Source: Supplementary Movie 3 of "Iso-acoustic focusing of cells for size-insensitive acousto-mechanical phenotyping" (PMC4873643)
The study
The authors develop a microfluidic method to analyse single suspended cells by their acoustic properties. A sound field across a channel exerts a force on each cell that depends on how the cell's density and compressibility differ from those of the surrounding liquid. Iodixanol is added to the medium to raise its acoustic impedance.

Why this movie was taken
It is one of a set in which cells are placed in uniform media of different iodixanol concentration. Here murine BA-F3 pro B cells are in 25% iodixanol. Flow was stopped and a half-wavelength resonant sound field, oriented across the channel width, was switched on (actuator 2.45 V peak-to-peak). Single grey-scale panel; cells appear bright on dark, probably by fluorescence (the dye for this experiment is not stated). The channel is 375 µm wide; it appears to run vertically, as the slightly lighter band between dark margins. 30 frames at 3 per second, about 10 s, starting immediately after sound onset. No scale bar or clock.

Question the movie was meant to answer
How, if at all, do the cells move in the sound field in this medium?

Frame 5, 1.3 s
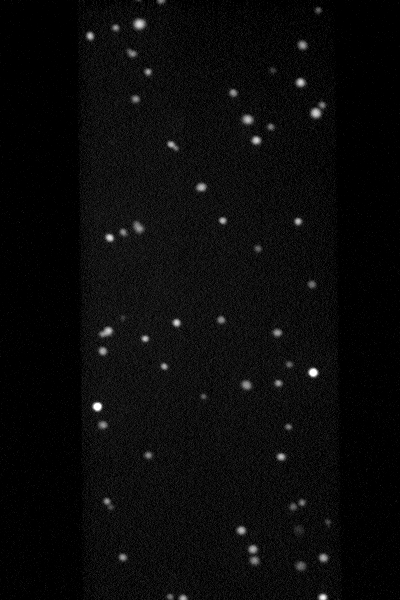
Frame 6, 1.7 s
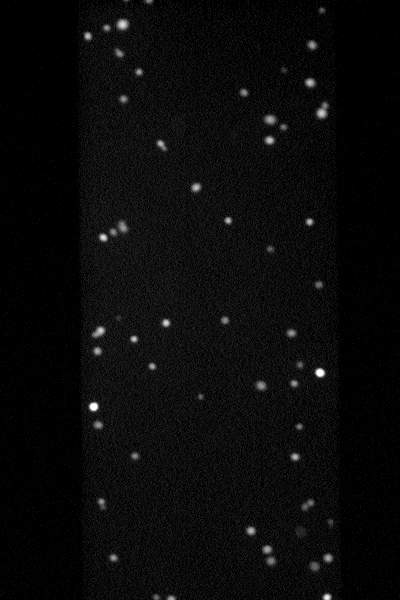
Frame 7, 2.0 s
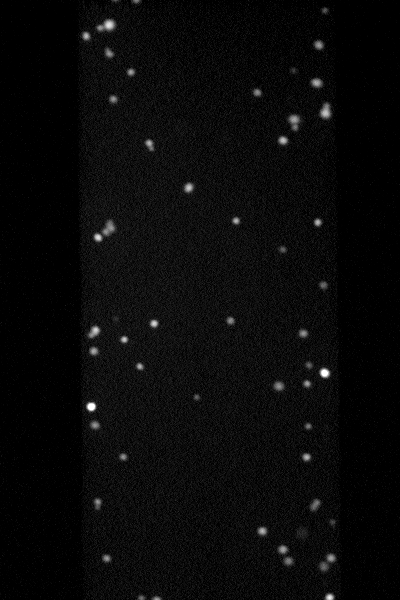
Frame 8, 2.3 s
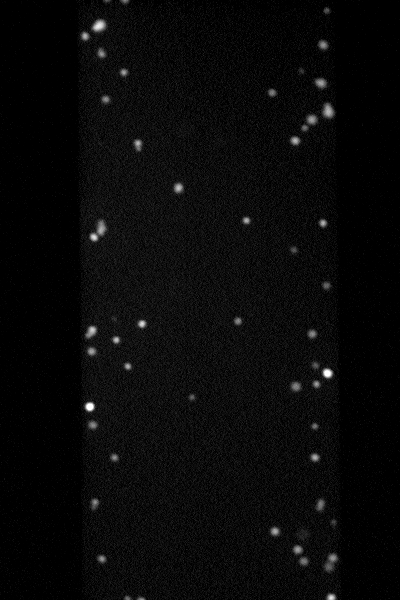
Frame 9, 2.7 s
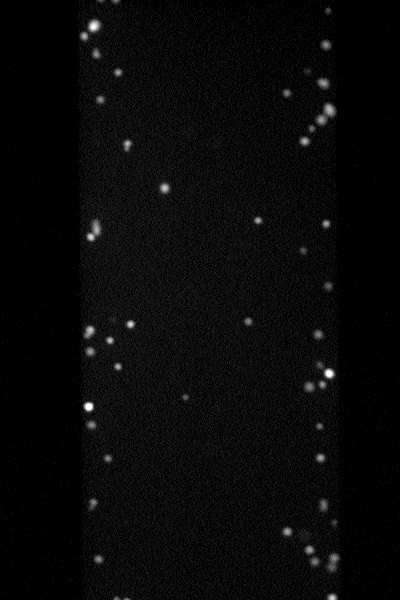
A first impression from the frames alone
The cell that escapes the wall band was already an unusually slow outward mover before it blurred. Seen: between 1.7 and 3.3 s this ordinary-looking, medium-bright cell moves outward at roughly 28 µm/s and falling. The lobed cell nearest it along the channel crosses the same lateral zone shortly afterwards at about 45 µm/s. By eye the escaper is also slower there than the small dim straggler, which my notes called the weakest responder. The straggler is the second cell to turn back. Inference: a cell whose acoustic mobility is too low relative to streaming cannot be held at the wall, so early outward speed may predict late escape. This would make retention a live sorting threshold on effective impedance or size within one cell line, not a random late accident. A gradual change of impedance after iodixanol entry is less economical, because the weakness is present from the start, but a cell already damaged at time zero still fits.

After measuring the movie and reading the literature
The cell that drifted back was slow early
In a sound field that pushes most cells to the channel walls, the one cell of 49 that clearly drifted back had moved outward unusually slowly while still in sharp focus, and the source paper already plots a matching looping cell and attributes such motion to liquid circulation stirred by the sound.

First, what is missing: this movie cannot give cell depth, size, impedance or viability, and the direct test of the reader's forecast, early speed against later return, is not significant (20 cells, rho -0.35, p = 0.13).

Most BA-F3 cells in 25% iodixanol are pushed from the channel's middle to its side walls. One of 49 tracked cells clearly comes back: it approaches to 39 µm from the left wall, then drifts back to 116 µm. The first reader said it was already slow on the way out. It was.

It covered 25 µm/s over frames 6-11, against 41 µm/s for the lobed neighbour in the same zone. The driving force varies across the channel, so I divided speed by the expected sine profile. In the first second of motion the escaper scores 39 µm/s, the lowest of 28 bright cells, whose others average 63 with SD 11. Two dim, briefly tracked objects were slower. Blur came only later. The small dim straggler is different: its early corrected speed was ordinary, and it looked slow mainly because it began near the midline, where the force vanishes.

The explanation is ordinary. Sound also drives slow rolls in the liquid. In 20% iodixanol, where cells nearly match the medium, 21 of 32 tracks go out and return; in 10%, none of 40 does. Scaling the outward speeds at 20% by voltage squared gives a median of 23 and maximum of 51 µm/s. Only 3 of those 13 exceed the escaper's 39, so it probably felt some outward push as well as the flow. The scaling assumes similar resonance.

Why this cell is weak remains open. Speed rises with spot width and brightness, so size probably matters, but equally narrow cells moved much faster. A small depth offset or a damaged cell is not excluded. One graded result supports the reader: early speed correlates with how close cells get to the wall (rho -0.69; -0.64 without the escaper).

The source paper already contains the finding. Figure 2 counts about 13% of cells at 25% as zero contrast, Methods define that class by velocity reversal, and the text blames streaming. Supplementary Figure 3c matches this movie, and 3f plots a cyan curve that moves outward more slowly than the green cells and loops back, closely resembling my curve for the escaper. A later paper says streaming limits separation of such cells in uniform media.

The observation is confirmed and its streaming cause is already known. Early speed as a forecast of escape is unproven.

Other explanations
1. Different starting depth, slowing an ordinary cell. For: depth matters; a defocused object moves at only about 9 µm/s and 20% cells vary widely. Against: the escaper's width (2.17 px) matches in-focus cells, and cells of equal width move at 50-71. Offsets within the depth of focus are invisible. About 15% as main cause.
2. Gradual change of impedance after iodixanol entry: unnecessary, since the deficit is there in the first moving steps. Not directly tested; about 3%.
3. Dead or damaged cell: a possible reason for altered impedance within the best explanation; no viability marker, cannot tell.
4. Neighbour interaction: no contact seen before the turn; about 1%. It could affect the third, crowded slow cell.
5. Tracking, drift or fading artefact: excluded for the escaper by 0.08 px jitter, a continuous 30-frame track and static first frames.

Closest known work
Nearest is the source, PMC4873643 (text passages, Methods, Figs 1 and 2, Supplementary Fig. 3, reviews opened): same motion, class and cause, apparently the same cell plotted. Left as new: only the correlation of early speed with closest approach, and the unproven forecast of return.
PMC7615610 (passages opened): near-zero-contrast cells in homogeneous media are highly affected by streaming, which prevents deterministic size-insensitive separation; differs in neutrophils/K562 and gradients.
PMC11021555 (passages opened): mononuclear cells in iodixanol without enough negative contrast to reach the walls; differs in continuous flow and cell mixture.
Rezayati Charan and Augustsson 2023, Acoustofluidic three-dimensional motion of suspended cells at near-zero acoustic contrast in homogeneous media: title only, from the reference list of PMC11021555; not found in PMC, not opened. By its title it may already contain the rest.

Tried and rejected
Whole-track mobility fit for the escaper: rejected because its motion reverses (gave -2.4). Early speed versus return across cells: tested, not significant. Early speed versus retention in the 20% movie: few retained cells, mixed depths, identity swaps, so not used. The first tracker lost fast cells and was rerun with wider gates. Straggler as intrinsically weakest responder: rejected, its initial corrected speed is ordinary. Purely streaming-driven escaper: not favoured, since only 3 of 13 scaled 20% cells are faster. Size alone: not excluded but insufficient, as equally narrow cells are faster.

